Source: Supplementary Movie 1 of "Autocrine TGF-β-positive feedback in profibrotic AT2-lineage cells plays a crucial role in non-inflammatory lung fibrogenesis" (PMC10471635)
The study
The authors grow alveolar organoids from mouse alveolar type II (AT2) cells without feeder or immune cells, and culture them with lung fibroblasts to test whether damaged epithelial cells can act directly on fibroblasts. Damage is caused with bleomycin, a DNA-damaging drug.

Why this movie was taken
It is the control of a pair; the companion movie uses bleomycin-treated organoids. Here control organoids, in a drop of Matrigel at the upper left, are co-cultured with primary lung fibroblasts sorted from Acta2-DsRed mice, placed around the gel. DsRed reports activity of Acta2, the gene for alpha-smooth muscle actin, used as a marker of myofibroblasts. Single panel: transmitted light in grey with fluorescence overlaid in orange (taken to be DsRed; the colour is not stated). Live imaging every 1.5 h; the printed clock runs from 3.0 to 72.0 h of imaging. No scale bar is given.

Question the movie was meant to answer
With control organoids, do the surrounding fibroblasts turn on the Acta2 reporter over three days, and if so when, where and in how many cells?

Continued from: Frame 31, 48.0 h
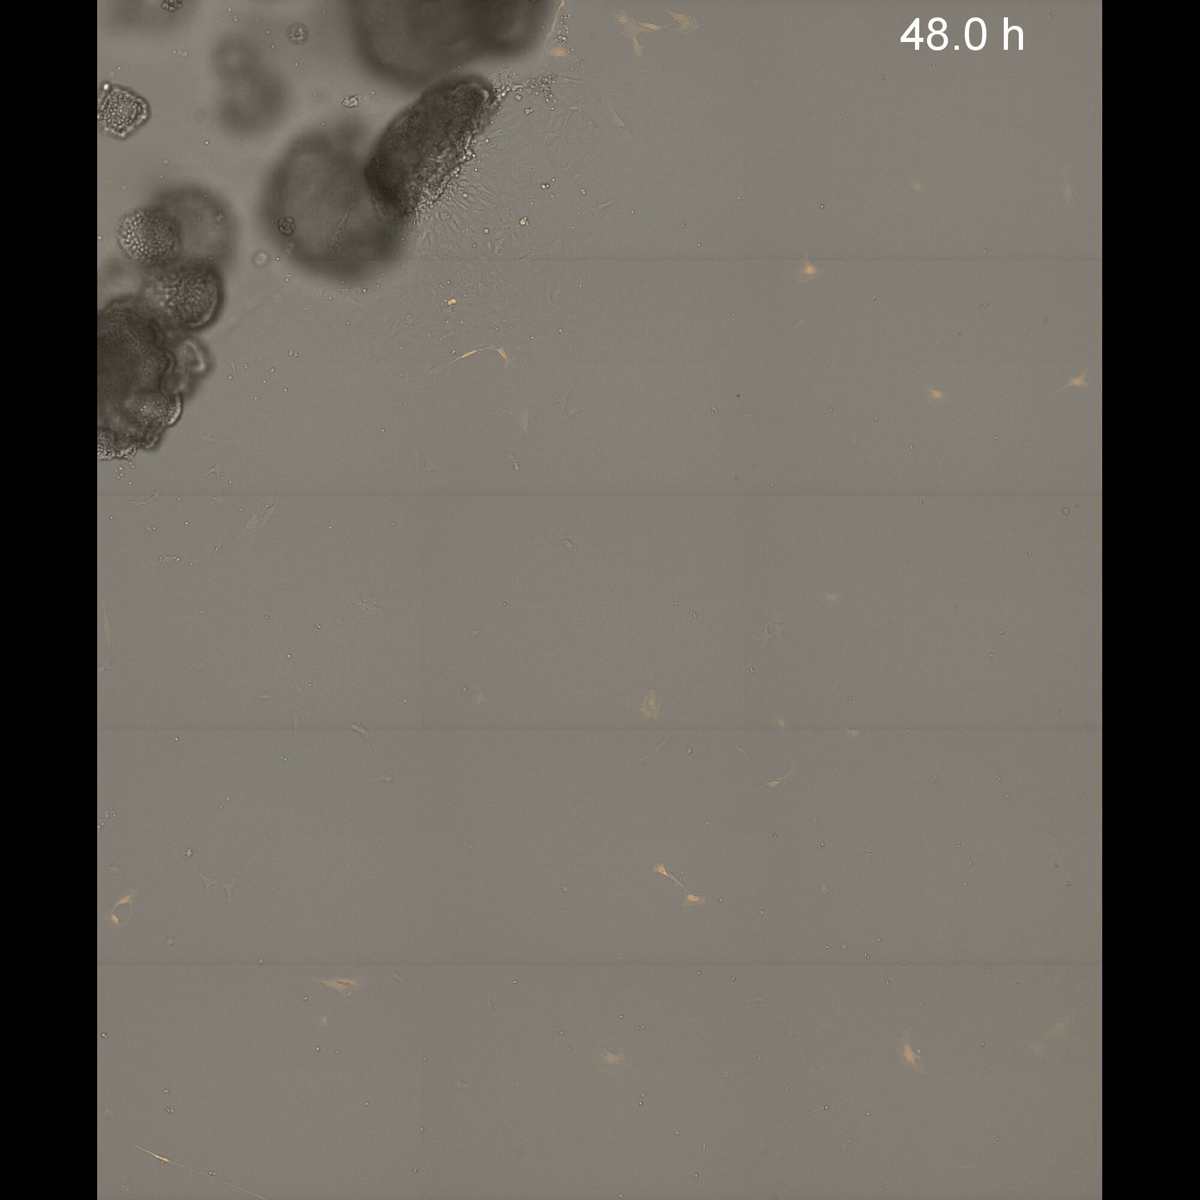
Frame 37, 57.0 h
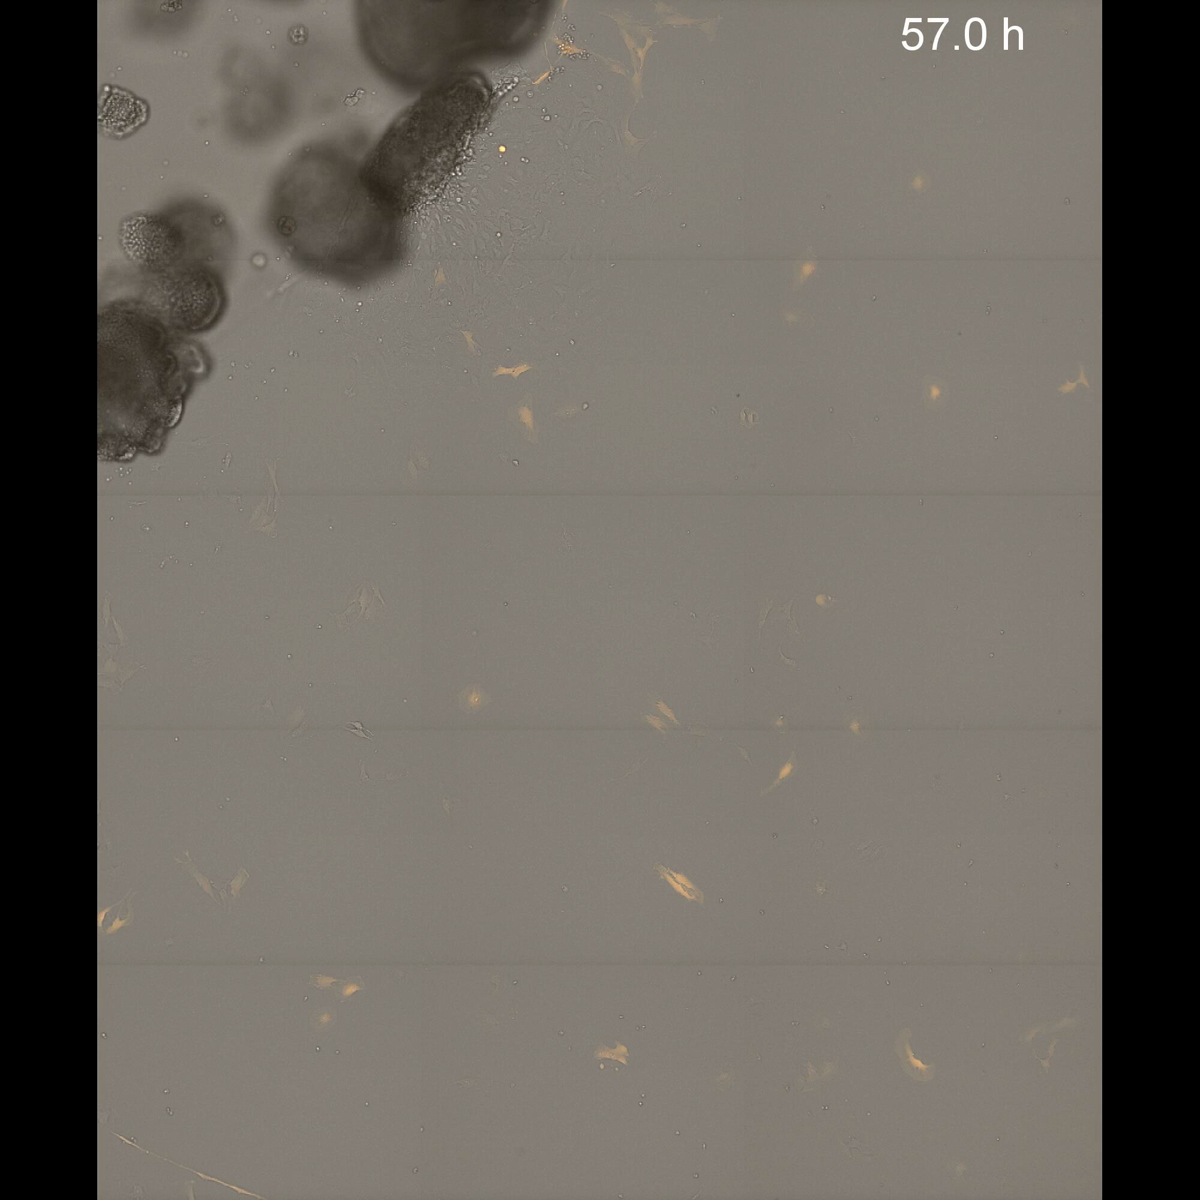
The Acta2-positive population is growing by division and by faint cells brightening. Positive cells rise from about 30 to about 45, but total DsRed more than doubles, so much of the gain is each cell accumulating reporter. The compact body below the apron at 48 h is replaced by two dimmer, flatter cells by 49.5 h, which then move apart. This is consistent with mitosis, and the dimming supports cell thickness as the cause of the earlier brightness. The linked daughters of the cell that left the apron draw back together by 51 h; their combined DsRed is kept and a dark seam shows by 55.5–57 h, so they are probably two overlapping cells. Far from the gel, a spread body with a seam opens into two parallel spindles.

Positive cells are also lost. One broad cell far from the gel, which held a large clear vacuole or gap, opens into a ring with a bright bleb at 55.5 h and contracts among fragments by 57 h, which fits death.

Most positive cells are far from the organoids, while the group at the upper gel edge spreads into long, branched cells. That group keeps a local influence possible, but widespread background activation still fits better.

A bright, round body crossing the apron never flattens, so it may be dying or autofluorescent. The apron remains largely DsRed-negative, and the collapsed large organoid darkens further.

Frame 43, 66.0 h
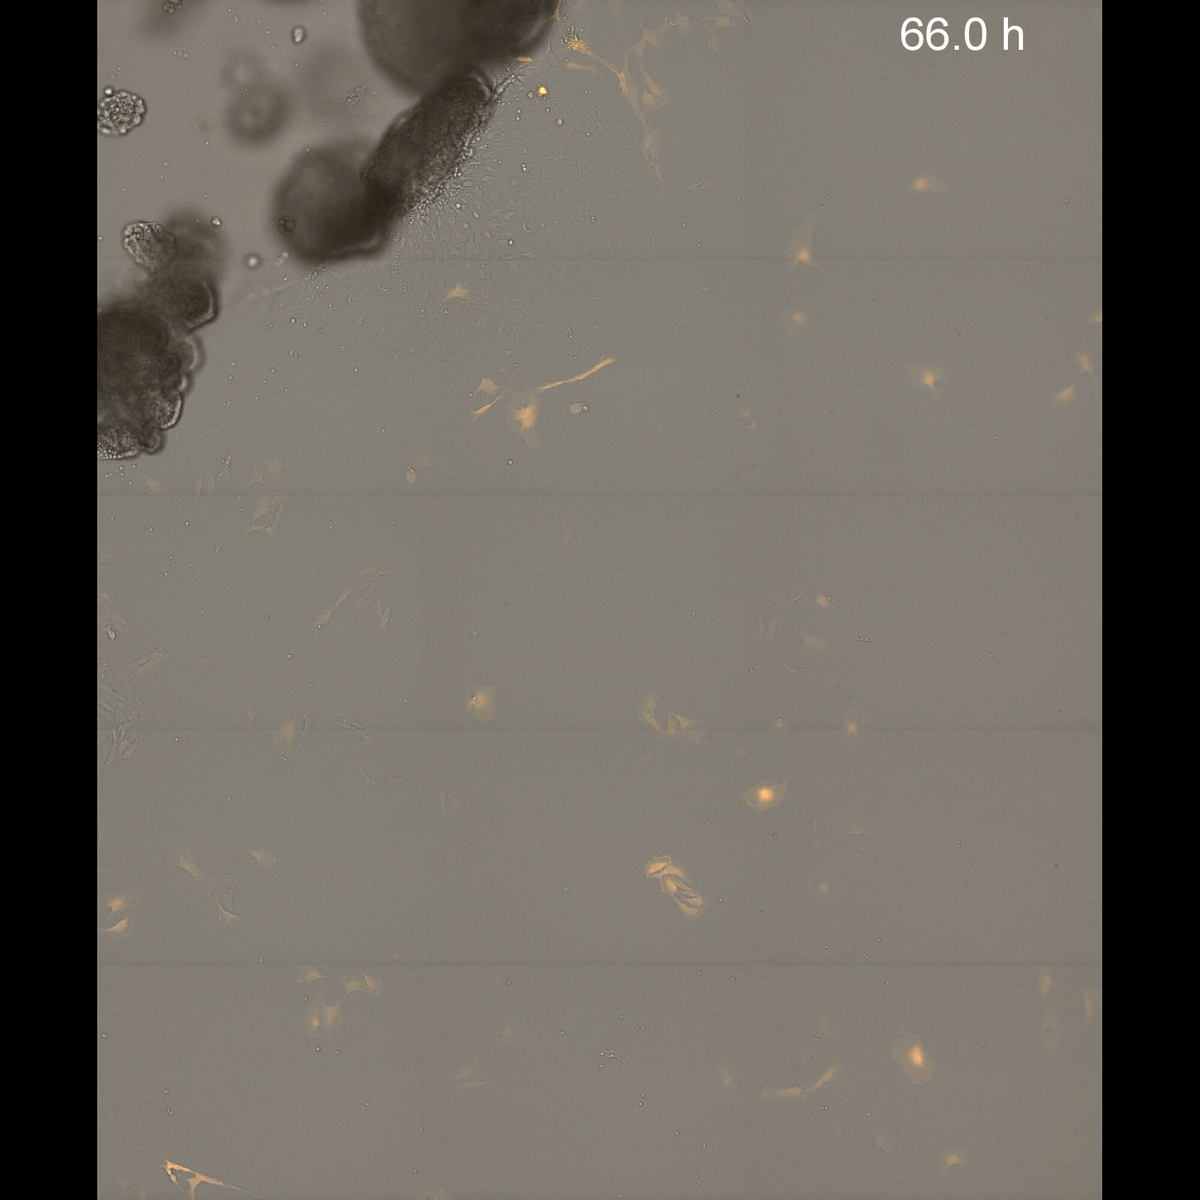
The Acta2-positive fibroblasts keep multiplying, so clonal growth now adds clearly to the count. Below the apron, one of the two overlapping daughters rounds into a bright dome beside a flat strip at 60 h; an arched form follows at 61.5 h, and by 63 h one thin spindle and one thicker, double-stranded one pull apart, which fits mitosis with perhaps three cells present. Far from the gel, the pair formed at 46.5 h becomes a tight cluster of about three or four cells after one end rounds up at 60 h, and the two parallel spindles also give several bodies by 66 h. Acta2 reporter activity and proliferation are therefore compatible here.

Not every change of shape ends in division: another distant spindle pulls in its ends and flattens into one broad cell with a bright centre. The cell that tore open at 55.5 h has lost almost all DsRed by 58.5 h and leaves fragments in place, so it died rather than crawled away.

The group at the upper gel edge forms a longer branched network reaching back to the gel, and by 66 h a positive spindle overlies the margin of the upper cyst. Positives remain widespread and the apron largely negative. Some isolated elongated fibroblasts show little DsRed, so spreading alone is insufficient. From about 63 h a crowded sheet of mostly negative cells enters from the field edge below the gel. The blurred cyst shrinks and gains a creased edge, consistent with continued fluid loss.

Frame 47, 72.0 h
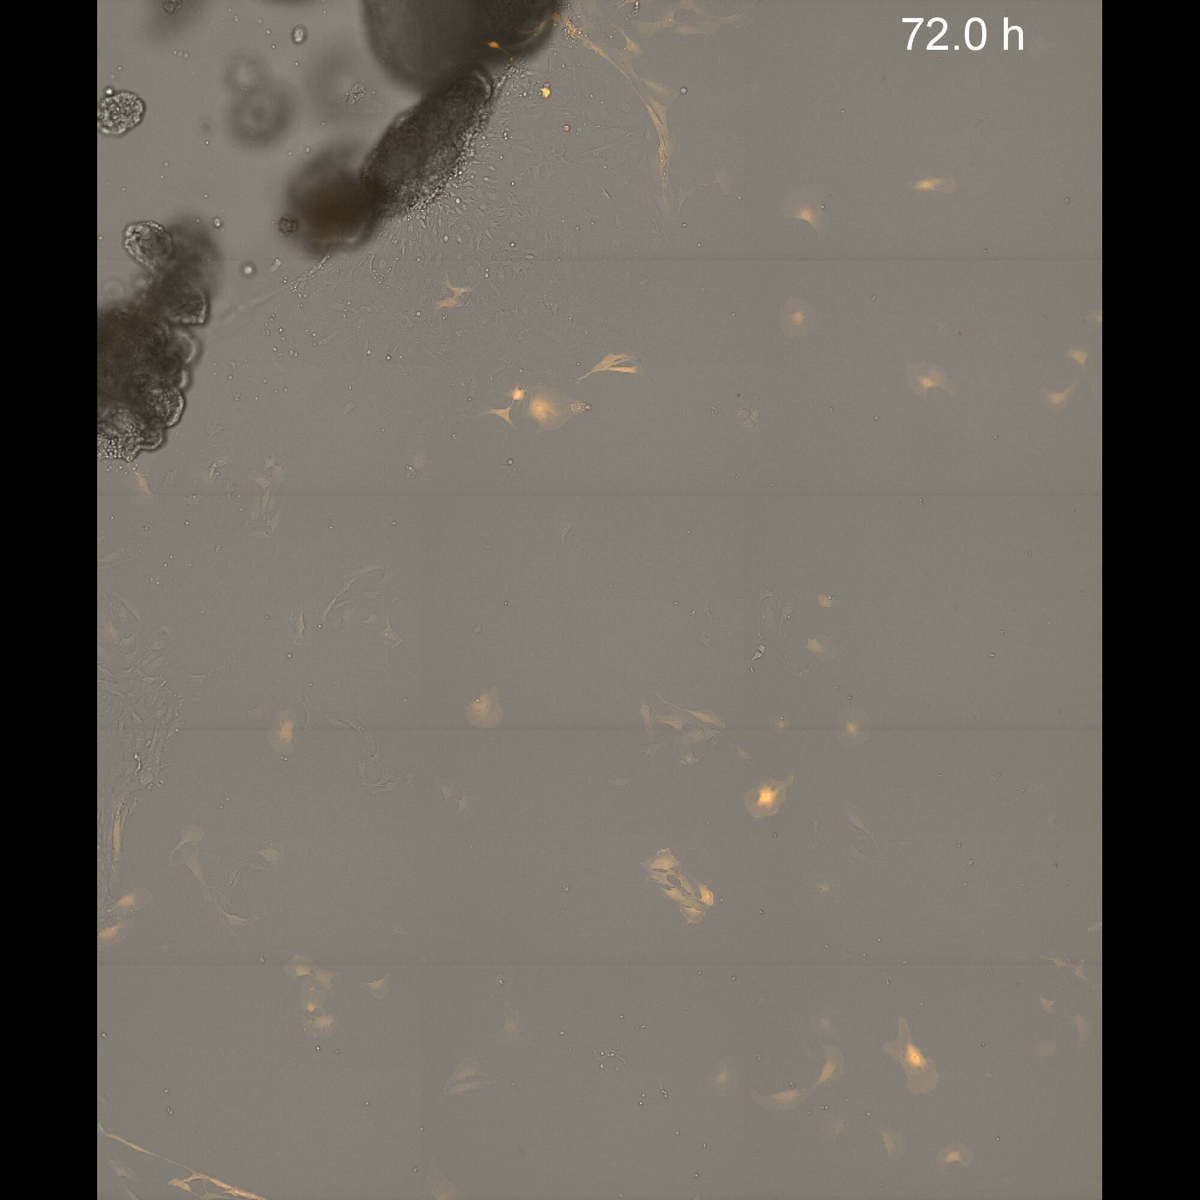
Division keeps enlarging the Acta2-positive population to the end of the movie. The star-shaped cell at the apron's outer margin retracts by 69 h, is a compact bright body at 70.5 h, and by 72 h is replaced by two thin, branched cells side by side. This is a clear mitosis completed within about 3 h, with daughters that respread quickly. Farther out, a cell touching a broad, flat one has rounded brightly by 72 h and may be next, though its outcome is not seen. The double-stranded spindle nearby opens into a fan and a straight spindle, so it was probably two cells travelling together.

Below the gel, the crowded sheet pushes farther in from the field edge with a ragged, active front. Most of its cells lack DsRed and a few at its margin are faintly positive; it resembles the apron, so it may be a second epithelial outgrowth rather than negative fibroblasts. At the upper gel edge, the positive cell over the cyst's margin has rounded.

The blurred cyst shrinks and darkens markedly, consistent with further fluid loss.

Control co-culture therefore does contain Acta2 activation: traceable from about 21 h and clear from 25.5 h, spread over the field, reaching roughly 60–80 positive bodies including inherited DsRed. Any effect of bleomycin-damaged organoids must be judged above this background.

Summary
AT2 epithelium in Matrigel and lung fibroblasts on the surrounding surface share medium, so organoid signals could reach fibroblasts by diffusion or contact. At 3 h most organoids are cysts and the fibroblasts are small, round and DsRed-negative. By 12 h most have lost their bright, round look, probably by attaching and flattening, and by 21 h the dense organoid is releasing an apron of flat cells, probably epithelial.

A trace of DsRed appears in one cell at the apron's edge at about 21 h and is clear by 25.5 h. Roughly a dozen cells are positive at 39 h, about 30 at 48 h and some 60–80 bodies by the end. New cells switch on first; from about 43.5 h division also adds to the count, while total DsRed grows faster than the number of positive cells. At least one positive cell dies, at 55.5–58.5 h. Positive cells spread into spindles, branched forms and broad, flat cells, probably helped by stiff plastic and serum. Meanwhile the large cyst folds and stops shrinking by about 33 h, and the blurred cyst next to the dense organoid darkens and finally shrinks through 72 h, consistent with loss of lumen fluid.

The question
Yes: some fibroblasts turn on the Acta2 reporter beside control organoids. The first is traceable at 21 h and clear at 25.5 h, and the frames at 39, 57 and 72 h show about 11, 43 and 74 positive bodies, including daughters that inherited DsRed. They are spread over the whole field. Per area they are about two to three times denser beside the gel at 48–57 h, including one branched group along its upper edge, but cells were also about twice as dense there at 3 h.

The movie answers when and where clearly, but how many only partly: division inflates the count, joined or overlapping cells blur it, and unlabelled fibroblasts are too faint to give a fraction. It cannot show whether organoids contribute, because fibroblasts alone are not shown. The companion bleomycin movie, measured the same way, has a similar number of positive bodies at 72 h (about 79) but about twice the total DsRed. With one field each and unknown display settings, this hints at stronger expression rather than more cells, and no more.

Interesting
First, the dense organoid spreads a largely DsRed-negative apron, and a similar crowded sheet enters below the gel from about 63 h. These could be AT2 cells flattening toward an AT1-like or transitional state; only the fibroblasts are described as carrying the reporter. I am fairly confident of the first outgrowth but not of its identity; lineage-labelled AT2 cells stained for SPC, KRT8 and AT1 markers would test it.

Second, several cysts collapse without bleomycin, so control epithelium may be stressed, leaky or compressed by a contracting gel. The collapse is clear; its cause is not. Culturing organoids with and without fibroblasts, with dextran leakage, forskolin swelling, cell-death dyes and beads in the gel, would separate these.

Third, Acta2-positive fibroblasts divide, and isolated fibroblasts differ strongly in DsRed, some staying elongated and faint. Cultured human fibroblasts also vary from cell to cell in αSMA (PMC6678602). Fibroblast subtypes may differ in activation threshold, with activation and proliferation compatible. Division is convincing in several cells; subtype is a guess. Nuclear-labelled tracking, αSMA staining, single-cell sequencing of sorted bright and faint cells, and softer substrates or a TGF-β receptor inhibitor would test this.

